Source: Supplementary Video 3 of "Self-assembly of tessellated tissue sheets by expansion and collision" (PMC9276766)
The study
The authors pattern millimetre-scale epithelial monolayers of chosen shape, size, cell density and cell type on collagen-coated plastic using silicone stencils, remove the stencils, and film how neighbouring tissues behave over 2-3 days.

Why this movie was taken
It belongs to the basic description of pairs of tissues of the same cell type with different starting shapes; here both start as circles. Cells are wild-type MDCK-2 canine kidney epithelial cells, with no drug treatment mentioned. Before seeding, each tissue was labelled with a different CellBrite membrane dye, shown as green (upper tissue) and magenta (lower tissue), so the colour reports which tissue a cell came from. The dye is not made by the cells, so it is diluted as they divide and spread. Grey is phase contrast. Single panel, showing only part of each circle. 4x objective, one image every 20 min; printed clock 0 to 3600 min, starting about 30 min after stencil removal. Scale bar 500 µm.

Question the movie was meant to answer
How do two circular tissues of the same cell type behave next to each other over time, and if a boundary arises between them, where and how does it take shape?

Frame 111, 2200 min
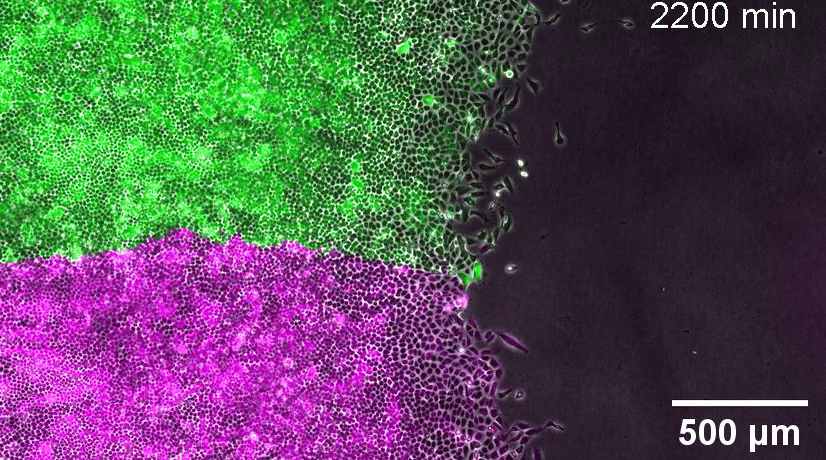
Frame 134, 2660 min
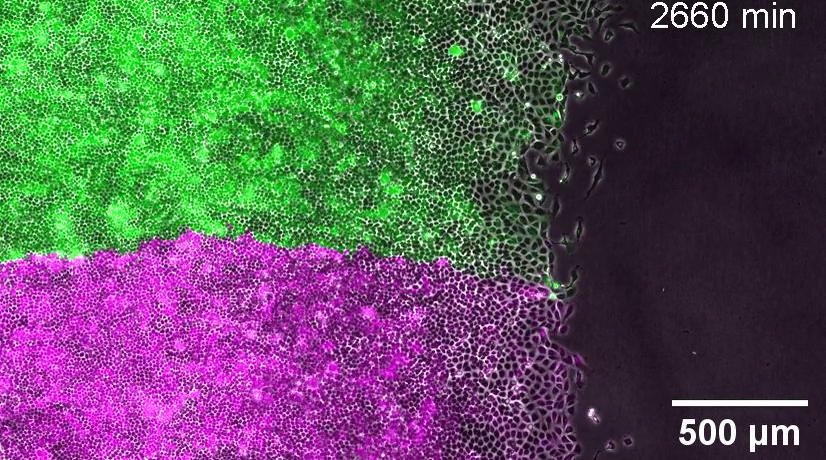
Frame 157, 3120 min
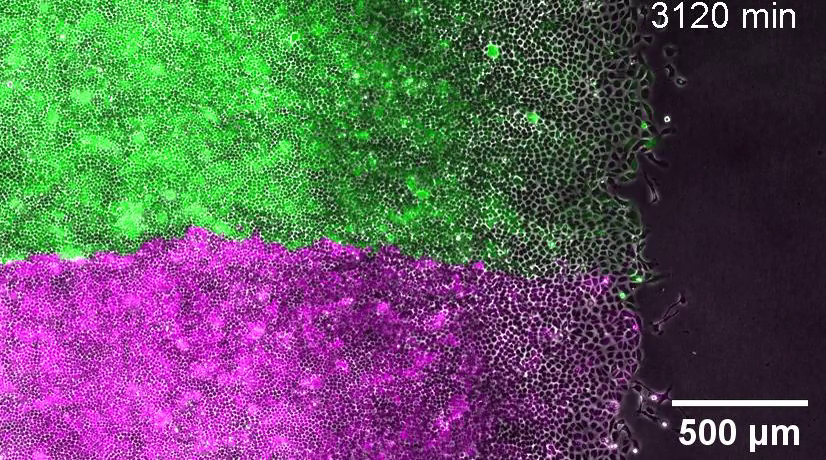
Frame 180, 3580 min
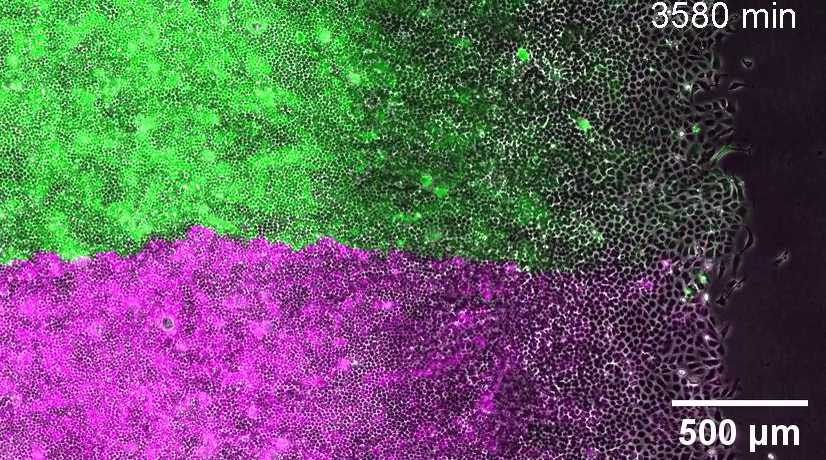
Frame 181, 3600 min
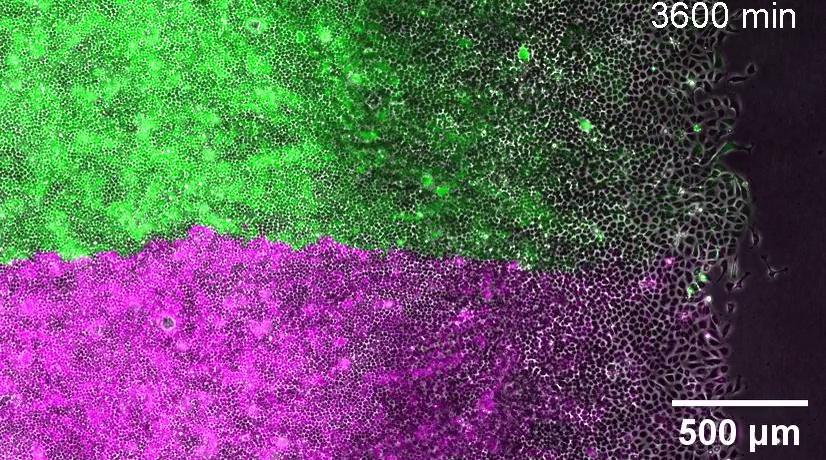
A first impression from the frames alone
A fixed part of the oldest seam carries both dyes together. Frames: one short stretch of the oldest seam shows both dyes superimposed as a thin, pale line. It is hinted at near 1940 min, clear from about 2460 min, and stays in place to 3600 min. The rest of the seam switches directly from one dye to the other. Inference: one tissue may locally ride over or under the other, cells there may stand tall in a compressed ridge, or neighbours may exchange dyed membrane. Any of these would mean the boundary is not a simple side-by-side wall everywhere. Glow from two saturated channels, or strong phase contrast, is the main rival explanation.

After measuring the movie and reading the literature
Whitened seam stretch, cause unresolved, haze likelier
In one movie, a piece of border about 0.1 mm long between two dyed cell sheets looks whiter than the rest for over a day, but the published colours cannot show whether the sheets overlap there or whether stray brightness merely falls on an ordinary border, which is somewhat likelier.

Whether this stretch of border carries both dyes cannot be settled from the published movie. The deciding tests, raw channels and a z-section, are unavailable, and the best substitute I could run turned out not to discriminate.

What is seen, in one movie and one lasting stretch, is real whitening. About 100 µm of seam near the left edge is paler than the rest from around frame 80 to the end, and paler than a stretch with similarly bright flanks (182 against 139). It drifts about 50 µm, and it is not alone: one patch comes and goes to its right and another sits at the view edge.

What the whitening means is less clear. If overlap is the only explanation allowed, the fit gives 12-16 µm, about one cell. An ordinary sharp border with a broad brightening on top fits the averaged profile better (5.4 against 9.9) and wins in 17 of 19 frames. But when I inserted true overlap into a plain part of the seam, the brightening model still won in 13 or 14 of 19 frames, against 18 of 19 with inserted haze. That count is therefore nearly uninformative. Only the size of the improvement, larger than either control gave, weakly favours extra brightness. The brightening is also not perfectly neutral, about 43 levels in green and 66 in red and blue, and the best averaged fit combines it with about 7 µm of overlap.

Hazy spots of nearly the same strength lie inside the green sheet, yet none reaches the seam value. They do not track dye strength, so bleed-through is unlikely, and a symmetric glow of the two dyes fits badly. I therefore think stray or out-of-focus brightness on a normal seam is likeliest, at about 55%, with real local overlap at about 20%. Whether cells are raised there, or form a small dome as dense MDCK sheets can, is untested. Dye exchange is possible in principle but has no direct support here.

In the only other movie measured, the rectangle collision, persistent paler seam spots also occur and follow local dye brightness (r 0.56), although fitted overlap there does not (r -0.41).

The source paper says sheets do not mix, and assigns each pixel to one colour. Its Fig. 1 and Supplementary Fig. 1 show segmented boundaries and roughness, not this strip. Searches found no matching report. The finding is a real display feature of unresolved cause and low interest without raw data.

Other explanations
(1) One tissue over the other by up to one cell width: about 20%. For: 12-16 µm if overlap alone, about 7 µm beside a bump (IQR 1.2-2.0 px over 19 frames); inserted overlap can look like a bump. Against: overlap alone leaves the broad excess unexplained (rms 9.9) and is best by BIC in 0 of 19 frames.
(2) Raised, crowded ridge or small dome without overlap: a physical cause for the haze, included in the 55% and not separable from simple haze. For: hazy bright patches touch the stretch. Against: no height data and no clear texture loss.
(3) Symmetric wide-field glow of two bright dyes: about 5% as sole cause. A long-tailed blur alone fits in 0 of 19 frames better than overlap (rms 20.0) and adds nothing to overlap.
(4) Dye exchange: about 5%. Such dyes can transfer between cells, but the whitening is local and weakens after about frame 169.
(5) Rigid channel shift: under 2%; it should affect the whole near-horizontal seam.
Remainder, about 13%: compression or other display effects, debris, or mixtures.

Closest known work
PMC9276766 (source, passages opened): same movie; states no mixing; reports crawling underneath only for MCF10A against MDA-MB-231. Left over: the pale stretch itself, unmentioned and unexplained. PMC10690596 (opened, passages): nearest physical precedent; confluent MDCK form fluid-filled domes in about 3 days; no dyed seam. PMC10353338 (opened, passages): DiI transfers between cells; other cells and setting. PMC13404738, PMC3053312, PMC4831833: listings only. Searches in checks gave no matching report; they match titles and abstracts only.

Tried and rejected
First script failed on an import. The green-minus-magenta width measure failed its own positive control and was dropped. The two-edge fit recovers overlaps drawn from its own model, a weak control because it assumes the model. The bump-versus-overlap frame count (17 of 19) failed as a discriminator when tested on inserted overlap and haze and is no longer used as evidence. Flank-brightness regression was inconclusive: whiteness correlates 0.28-0.85 with the dimmer flank depending on frame. Bleed-through and pure glow were rejected. The segmented Video 1 cannot test the effect.

